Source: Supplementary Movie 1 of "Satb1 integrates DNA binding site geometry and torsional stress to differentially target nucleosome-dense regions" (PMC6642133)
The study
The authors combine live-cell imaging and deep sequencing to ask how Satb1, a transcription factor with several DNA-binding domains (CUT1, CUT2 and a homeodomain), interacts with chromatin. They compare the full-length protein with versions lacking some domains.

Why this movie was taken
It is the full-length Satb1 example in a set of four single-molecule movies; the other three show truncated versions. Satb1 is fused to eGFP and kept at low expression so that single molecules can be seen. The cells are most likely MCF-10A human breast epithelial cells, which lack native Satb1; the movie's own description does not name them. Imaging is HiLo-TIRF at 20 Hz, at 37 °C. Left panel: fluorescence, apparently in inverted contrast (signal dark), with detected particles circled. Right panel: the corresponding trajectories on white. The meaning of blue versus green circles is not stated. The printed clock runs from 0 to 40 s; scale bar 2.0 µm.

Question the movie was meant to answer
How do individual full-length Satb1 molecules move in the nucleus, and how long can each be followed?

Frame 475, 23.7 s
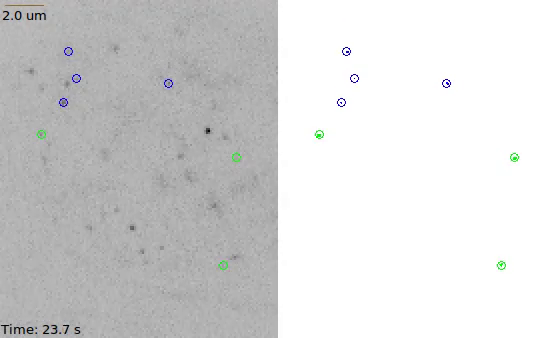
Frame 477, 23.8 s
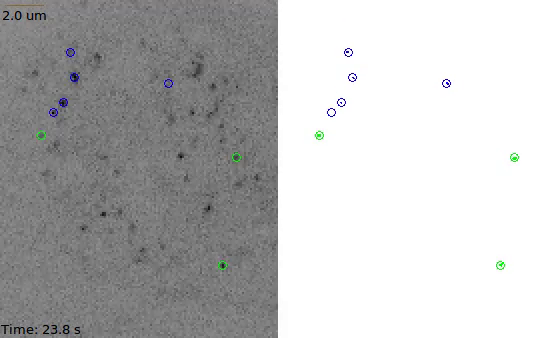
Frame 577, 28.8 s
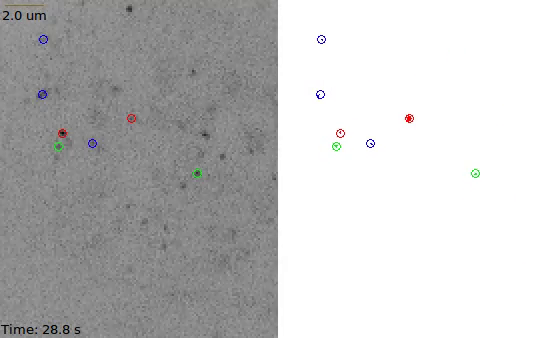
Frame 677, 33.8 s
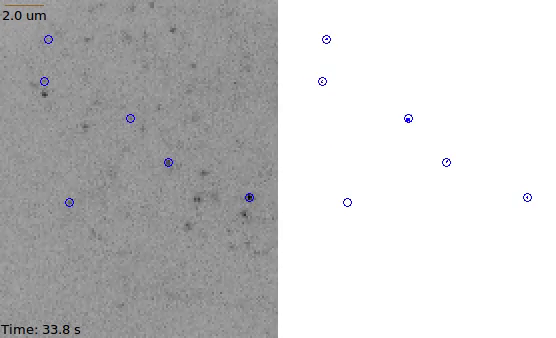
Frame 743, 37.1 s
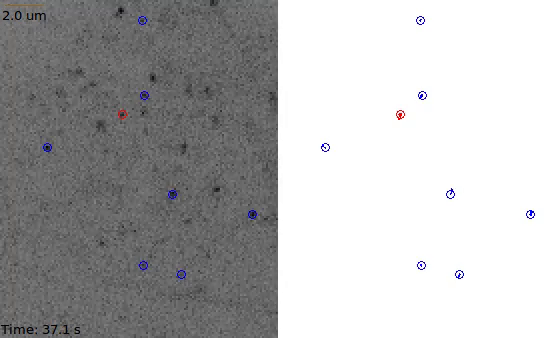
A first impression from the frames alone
Held Satb1 sites flare and return to a weak level without moving. Seen: the central site is weak at 25.1 s, strong at 26.2 and 27.4 s, then weak at 28.6-29.7 s in nearly the same place. The left-hand site is strong at 28.6-28.8 s, weak at 29.7-30.8 s, strong again at 32.0 s and weak at 33.1 s. Their flares are not synchronous, so whole-field focus is a poor explanation. Inference: blinking or local axial movement is simplest, but a second labelled Satb1 transiently joining a held one would also give an up-step and a down-step. Dimer and tetramer proposals from other work make this testable, not established here.

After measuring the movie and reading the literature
Some held Satb1 spots briefly double in brightness
After undoing the movie's frame-by-frame contrast stretching, 4 of 28 long-held Satb1 spots in one cell brighten at least 1.5-fold and dim again, but truncated Satb1 does so too and the levels are not stepped, so nothing here shows an extra molecule joining.

What cannot be tested comes first. Whether a flare is one flickering tag or a second Satb1 would need a single-eGFP control, two colours or an oligomerisation mutant. None is supplied: every construct keeps the dimerisation domain, and the N-only movie has one long track. The one test of copy number that could be run, discrete brightness levels, came out against added copies.

The displayed movie misleads, because each frame is contrast-stretched separately. I divided spot contrast by each frame's gain and used empty neighbouring positions as controls.

Real pulses remain, but they are uncommon. Brightening of at least 1.5-fold followed by dimming occurs in 4 of 28 long tracks of full-length Satb1 (0.37 expected by chance), 1 of 25 lacking the homeodomain and 2 of 31 of N-C1; injected doublings were found in about nine of ten trials. Each number comes from one cell. Both named sites are among the four. The left site is 1.9 times brighter for about one second; the central site doubles for about 0.4 s near 26.4 s and passes through intermediate levels.

Several details in the first reading fail. The central spot at 27.4 s is only 1.5 times its median, it is bright at 29.1 s where it was called weak, the left flare at 32.0 s is one sample, and just before it a second spot about 0.4 µm away pulls the track off site.

Dimming is not accompanied by widening, so simple defocus is unlikely. Light-sheet effects without blur remain possible.

For one fluctuating tag: brightness is better described by a single broad distribution than by levels, and the constructs do not differ significantly. For a second molecule: the left ratio is close to two, detected binders should rarely land on a held one by chance, and sites are revisited more than shifted positions. Dark-state return of eGFP would also produce revisits. I put flicker at about 65% and a joining copy at about 20%.

The source paper already plots the phenomenon. One trace in its Fig. 1i sits at a plateau, roughly doubles near 10 s, returns to the plateau and then drops. The authors read such regions as repeated arrival, capture and departure and, in the passages I read, do not analyse brightness steps. Counting molecules by calibrated intensity is established for other transcription factors. What is added here is a gain-corrected count, a width check and a negative test for discrete levels.

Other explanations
(1) A second labelled Satb1 joining, about 20%. FOR: near two-fold ratios (1.86/1.96 left, 2.27/1.65 central); detected binders should land by chance on top of all long tracks only about 0.28 times in FL; revisits within 4 px 14 versus 5.3±2.6 (p=0.006), also raised in deltaHD and N-C1. AGAINST: no discrete levels favoured; spot brightness spans 0.15-0.85 (5-95%), so doubling does not count molecules; the central two-level ratio 1.37-2.02 barely reaches 2; no arrival was resolved before the first left flare. The revisit excess may reflect eGFP dark-state return, broken tracks or shifted positions outside the nucleus. Deciding tests could not be run: all constructs keep the dimerisation domain, and the N movie has one long track.
(2) Axial movement or uneven HiLo light, about 10%. Volume-conserving defocus is contradicted by unchanged width; change of excitation without blur is not excluded.
(3) Passing neighbour, about 5% for the main flares; likely for part of the 31.5-31.8 s brightening, where a second spot is resolved.
(4) Display scaling alone: rejected for the main flares; it exaggerates 27.4 s.

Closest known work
Nearest: PMC6642133 (source, opened). Same protein and imaging; Fig. 1i plots a hotspot trace that roughly doubles from a plateau and returns. Different: described as arrivals and departures at hotspots, without comparing brightness, width or truncations. What is left as new is only the gain-corrected count and width check.
PMC4454023 (passages opened): CREB in vitro shows two-step intensity drops taken as a dimer, plus nuclear hot points; different protein and dye, down-steps only.
PMC5602325 (passages opened): GFP-Mig1 in yeast, calibrated to single GFP, clusters turning over in units of about 7; has the calibration missing here.
Listing only, not opened: PMC3958349, PMC10954219, PMC12490858, PMC10457122; no returned title or opening reports brightness doubling of a held SATB1.

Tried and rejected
Reading intensity from displayed frames (per-frame stretch). Whole-field focus (weak correlation among most tracks; one pair reaches 0.43). Volume-conserving defocus. Discrete doubling as evidence of copies (tested in a check, came out against). Construct difference (Fisher p=0.41 for any pulse, 0.22 for large ones). Threshold selection of bright frames replaced by time windows. One script failed on memory, rerun in a check. Searches for GFP blinking and SATB1 tetramers gave no direct precedent. Two-spot fits elsewhere at the left site sometimes favour a weak second component 6-8 px away (for example frames 577, 585, 587), attributed to neighbours.

